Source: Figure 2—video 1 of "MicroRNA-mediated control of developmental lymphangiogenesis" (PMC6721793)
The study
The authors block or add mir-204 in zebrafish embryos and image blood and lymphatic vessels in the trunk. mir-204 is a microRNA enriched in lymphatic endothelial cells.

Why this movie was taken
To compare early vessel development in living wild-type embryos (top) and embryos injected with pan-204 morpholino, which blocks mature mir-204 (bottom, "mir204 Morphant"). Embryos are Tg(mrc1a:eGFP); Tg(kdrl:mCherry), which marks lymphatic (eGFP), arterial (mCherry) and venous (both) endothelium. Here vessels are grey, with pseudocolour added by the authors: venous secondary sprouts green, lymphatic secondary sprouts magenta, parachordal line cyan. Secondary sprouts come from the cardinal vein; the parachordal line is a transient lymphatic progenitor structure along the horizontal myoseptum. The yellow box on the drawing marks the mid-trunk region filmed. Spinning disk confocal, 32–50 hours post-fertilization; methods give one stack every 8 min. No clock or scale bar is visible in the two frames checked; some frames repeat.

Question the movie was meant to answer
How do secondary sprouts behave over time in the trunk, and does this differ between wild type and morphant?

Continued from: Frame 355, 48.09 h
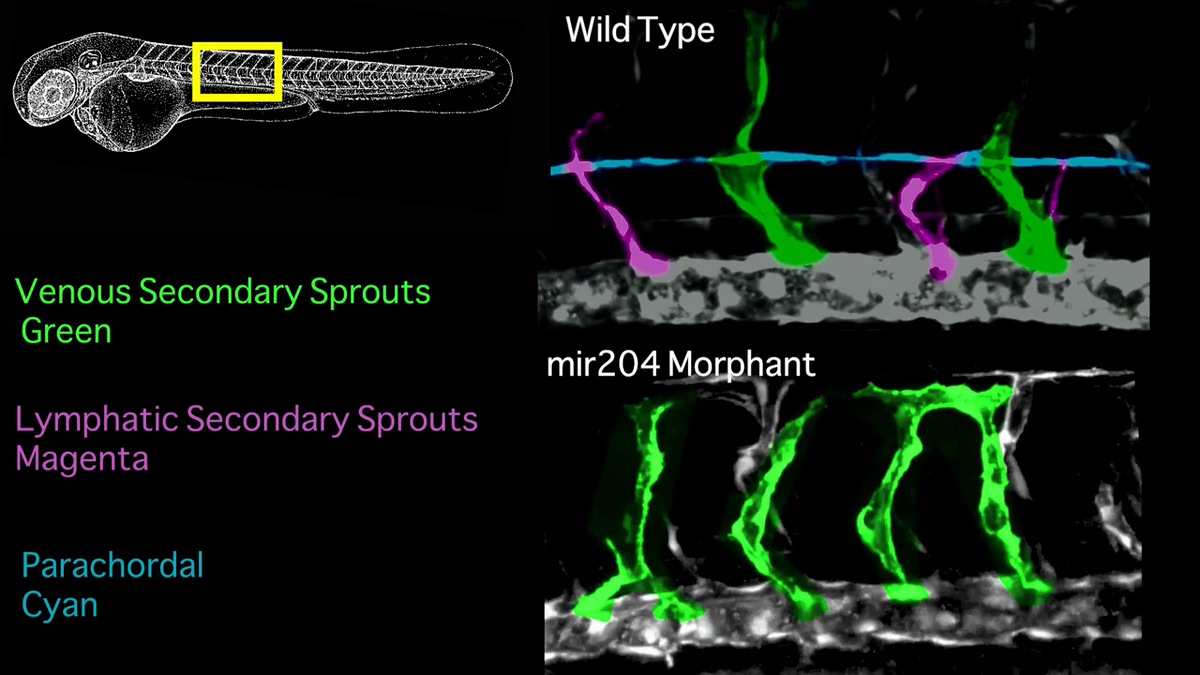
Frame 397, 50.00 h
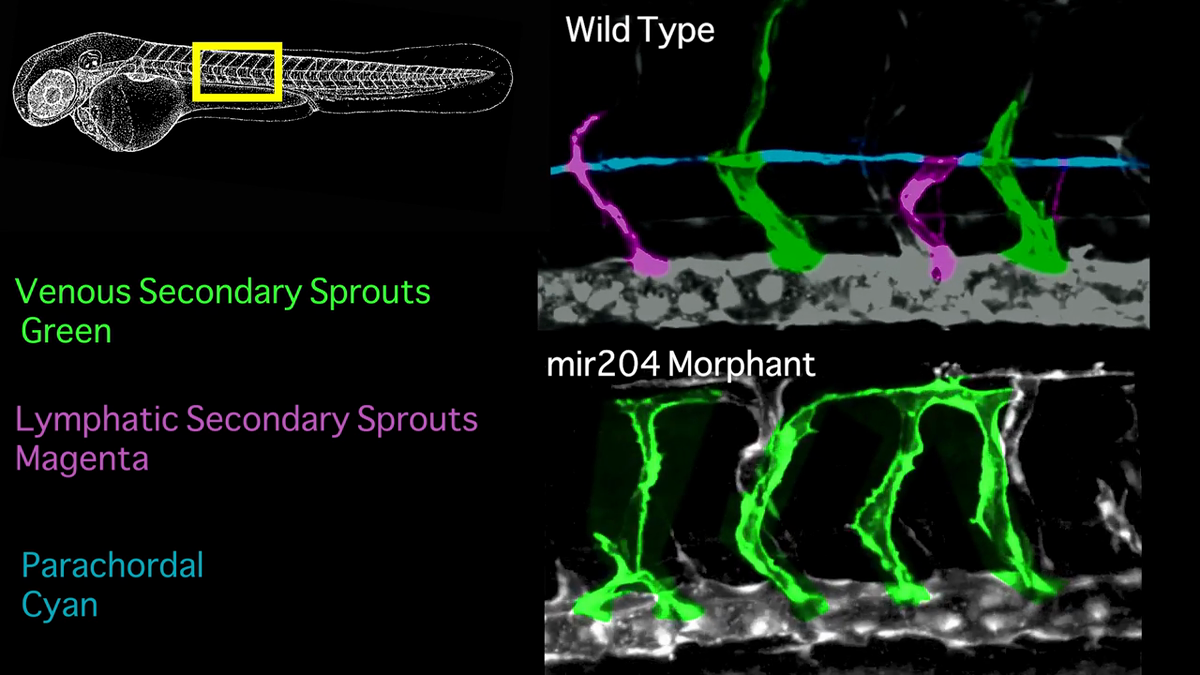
The morphant's venous sprouts are linking into a continuous dorsal network. The climbing sprout joins the dorsal bridge to the tallest sprout by about 49 h, and the join then thickens, so three neighbouring veins now share one path, probably part of the dorsal vessel. The arch's stalk also extends sideways toward the next intersegmental vessel. That vessel's severed lower end opens from about 49 h into a rounded, dark-centred pouch against the climbing sprout, perhaps a lumen inflating in a blind-ended stump, while the thin ventral remnants persist. Small protrusions above the bridge suggest continued endothelial activity.

In the wild type, vein building also continues: the later venous sprout fills out and climbs along its intersegmental vessel above the parachordal line. The line and rooted sprouts hold, and the first lymphatic sprout's dorsal process thickens and brightens.

By 50 h the morphant still has no marked lymphatic sprout or parachordal cell, despite five venous sprouts. This supports a selective need for mir-204 in lymphatic formation, though one embryo per condition cannot exclude late recovery or off-target morpholino effects.

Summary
The cardinal vein supplies a second wave of endothelial sprouts that builds both veins and lymphatic progenitors; in other work, both classes depend on Vegfc–Flt4 signalling (PMC8205915). In the wild type, venous and lymphatic sprouts were already present at 32 h. Cells turned along the horizontal myoseptum from about 34.3 h, and by 42.95 h had joined into a nearly continuous parachordal line. This line held to 50 h while most lymphatic stalks stayed rooted in the vein. One vein neared dorsal vessel level at about 40–41 h, and a second was still climbing at 50 h.

In the morphant, two marked venous cells still lay in the vein at 32 h. They left between about 32.5 and 34 h, and three more were marked by 36.2 h. Two converged, so five roots formed four venous trunks. These climbed along intersegmental vessels, reached dorsal vessel level from about 40 h, and three were linked there by about 49 h. Dark interiors suggest lumens. Neighbouring strands flickered, then several broke from the vein between about 45.7 and 46.7 h, suggesting arterial root disconnection, though flow isn't shown. No lymphatic sprout or parachordal cell was marked.

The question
The movie answers clearly for these two embryos, but only partly for mir-204's role. In the wild type, venous sprouts climb dorsally while lymphatic sprouts, and cells from venous sprouts, build the parachordal line (36.59 and 42.95 h). In the morphant, every traced sprout stays venous and the line is absent through 50.00 h. The morphant starts later (32.00 h), but its leading vein reaches dorsal vessel level at about the same time as the wild type's (40.86 h), which makes general delay an unlikely sole cause. One embryo per condition, author-assigned identities and possible morpholino off-target effects limit the conclusion. Mutants, rescue with mature mir-204 and imaging beyond 50 h would strengthen it.

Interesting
1. All four morphant trunks become venous, whereas the wild type has two large venous sprouts among its lymphatic ones; normally about half of secondary sprouts become veins (PMC8205915). Would-be lymphatic progenitors may take venous fate, or may simply fail while veins form normally. Confidence is low, given few segments. Test by tracing Prox1-positive cells, scoring their death and counting intersegmental veins across many embryos.

2. The wild type's advanced venous sprout also sends out both parachordal arms while climbing dorsally (36.59 h), so one sprout probably serves both fates. Confidence is moderate, because adjoining cells could be merged by the tracing. Test by photoconverting single cells and following their Prox1 levels and daughters.

3. The wild type's first lymphatic sprout extends dorsally past the line (46.73–50.00 h) while still rooted in the vein. This could be early lymphatic migration along an intersegmental vessel, a route known from arterial ones (PMC9042226), or exploration. Confidence is moderate for the growth, low for its meaning. Test with longer imaging, an arterial label and blocked Cxcl12–Cxcr4 signalling.

